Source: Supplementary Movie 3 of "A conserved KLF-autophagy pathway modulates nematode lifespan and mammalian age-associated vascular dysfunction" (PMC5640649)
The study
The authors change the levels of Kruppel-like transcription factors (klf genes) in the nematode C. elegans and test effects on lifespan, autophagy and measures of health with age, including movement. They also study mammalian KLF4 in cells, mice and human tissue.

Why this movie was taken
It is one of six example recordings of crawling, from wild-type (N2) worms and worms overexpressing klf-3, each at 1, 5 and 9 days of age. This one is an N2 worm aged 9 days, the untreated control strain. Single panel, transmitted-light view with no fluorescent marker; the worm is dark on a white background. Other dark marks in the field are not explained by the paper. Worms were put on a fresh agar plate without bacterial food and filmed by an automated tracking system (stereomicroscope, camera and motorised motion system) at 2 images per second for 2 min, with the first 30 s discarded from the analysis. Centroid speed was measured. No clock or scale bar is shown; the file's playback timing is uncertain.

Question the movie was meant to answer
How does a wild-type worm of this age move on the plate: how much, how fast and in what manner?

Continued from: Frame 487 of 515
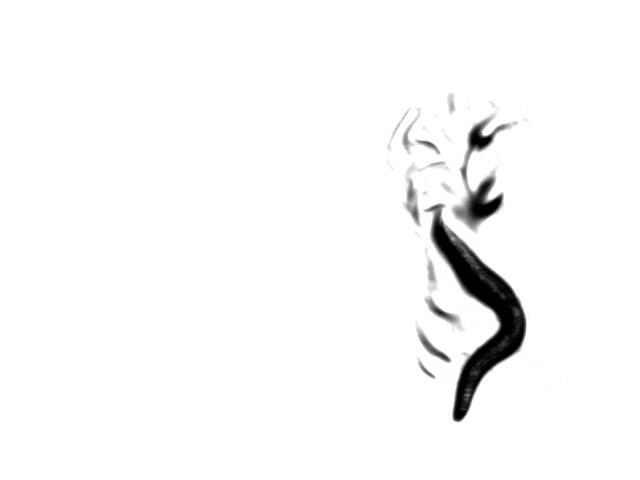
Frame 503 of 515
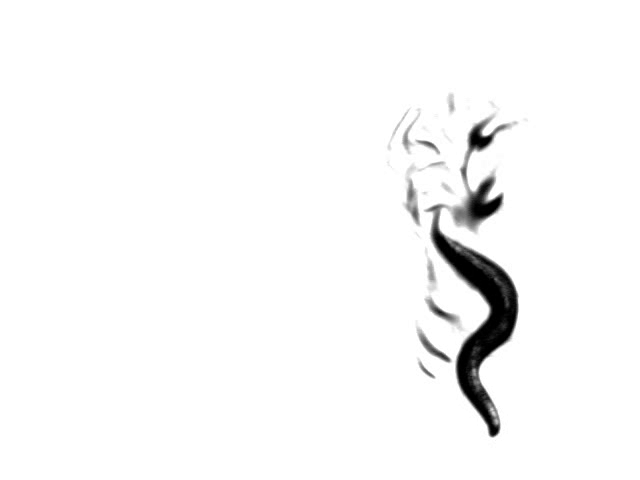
The worm holds its new head bend long enough to hand it to the neck, so the forward wave completes another half-cycle. The head curls deeper to the same side, quickly at first and then more slowly, and almost stops. It then straightens rapidly and extends, with a slight counter-curve beginning at the tip. Meanwhile the bend deepens and settles farther back, behind the head, and the opposite mid-body bend shifts tailward, restoring a clear S. This again fits B-type motor neurons relaying a sustained contraction. The quick release after a long hold suggests that the head's antagonistic switch is fast once triggered, and that any delay lies in triggering it.

The rear, nearly straight last time, now curves more just ahead of the tail, so its muscles can probably still respond weakly. The mid-body bend slips back by roughly 5–10% of body length, while the tail tip stays nearly anchored. The head moves about an eighth of body length, mostly sideways, so the wave still produces little whole-body travel.

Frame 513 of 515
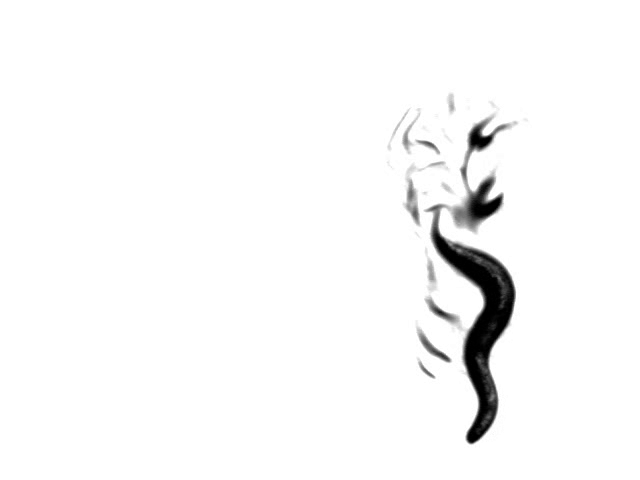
The worm begins the next half-cycle of its forward wave: the slight counter-curve at the head tip grows into a full opposite bend, which shows that it was the start of a real antagonistic switch. The head swings across quickly, almost holds, then partly straightens and extends, leaving a shallow bend in the neck. The recording ends too soon to show whether this swing will recruit the trunk.

The earlier front bend opens as it moves tailward, and the mid-body bend shifts back while the rear stays curved just ahead of the tail. B-type motor neurons are therefore probably still relaying the wave to rear muscle. The front bend slips back by about 7% of body length and the broad mid-body bend by at least 5%, while the tail tip stays in place and the head's movement is mostly sideways. The body's centre still gains about 2%.

By the end, this day-9 worm makes deeper alternating bends and moves more steadily than in its stalls: the centre has advanced about 12% of body length since the head made its sustained bend at frame 433. Even so, most of each wave is lost, so its low displacement reflects poor thrust as well as the earlier pauses. Weak muscle and poor grip remain inseparable, although the better grip during the reversal on the same agar argues against slippery agar alone.

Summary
A worm crawls by alternating muscle contraction on its two sides and passing each bend along the body. From other work, B-type motor neurons, helped by stretch sensing, carry the forward wave, and A-type neurons the backward one [PMC5780044]. This day-9 worm probably keeps both programs. File timing is uncertain, so times are frame numbers. It crept forward with steering head swings (1–35), stalled while its head kept searching (35–95), then reversed quickly, its ends moving about 15% and its centre about 7% of body length (97–105). It resumed weak forward crawling, made a short advance (135–150), and stalled again until about 250. The wave then restarted and ran down the body with interruptions and little gain (259–325), followed by a modest advance (325–341). Coordinated half-cycles continued to 433 with heavy slip. From 433 to 513 the bends deepened and the centre gained about 12% of body length, roughly a third of the net advance in a sixth of the movie. Both ends finished just under two-fifths of a body length, and the centre about a third, ahead of where they began.

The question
The worm moves little, slowly and intermittently, mostly forwards, with one brief reversal and no completed sharp turn. Its head is far more active than its trunk, and its waves are coordinated but poorly converted to travel: about 30% of forward wave movement along the body becomes forward travel. The centre moves about 0.1 body length per 100 frames on average. Frames 1 and 513, compared against fixed marks on the agar, show the small net advance. Frame 105 shows the reversal, 325 a poorly curved trunk, 433 restored but weak alternation, and 513 a clear S. Absolute speed cannot be given without a scale bar or reliable timing. If the companion movies share the same frame interval, the day-1 wild-type worm covers about twenty times more body lengths per frame, the day-5 worm about six times more, and the day-9 klf-3 overexpressor roughly seven times more. That matches a decline with age and a klf-3 benefit, but with one worm each it cannot establish either.

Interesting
First, wave propagation outlasts thrust. The day-1 worm turns about four-fifths of its wave into travel, this one about a third. Aged worms also keep swimming coordination while their rhythm slows [PMC2877737]. The slip could mean weak muscle, altered stiffness or poor grip. I am fairly confident of the slip, not its cause. Tracking midline curvature and slip across ages, with muscle calcium imaging and varied agar firmness, would separate these.

Second, sustained head bends seem to recruit the trunk, whereas brief ones fade (401 versus 433–467). Holding a bend is not enough, however: during the stalls the neck bend stayed in place for about 60 and 100 frames without being passed back, so forward drive must also be present. Ageing might weaken head-to-body coupling. Confidence is moderate because only a few cycles show it. Optogenetically driving head bends of set duration, at several ages, while imaging B-type neurons would test it.

Third, the reversal ran about twice as fast as the best forward bouts and turned more than half of its wave into travel, on the same agar. Slippery agar alone therefore explains the forward slip poorly. From other work, worms that lose their premotor interneurons and A-type neurons creep forward with an oscillating head pulling a shallowly bent body, whereas loss of premotor interneurons and B-type neurons leaves robust backward bending [PMC5780044]. Forward drive may thus be impaired more than backward drive here, or the worm may have reacted to something unseen. Confidence is low from a single event. Comparing spontaneous, touch-evoked and AVA- or AVB-driven speeds in many worms would test this.

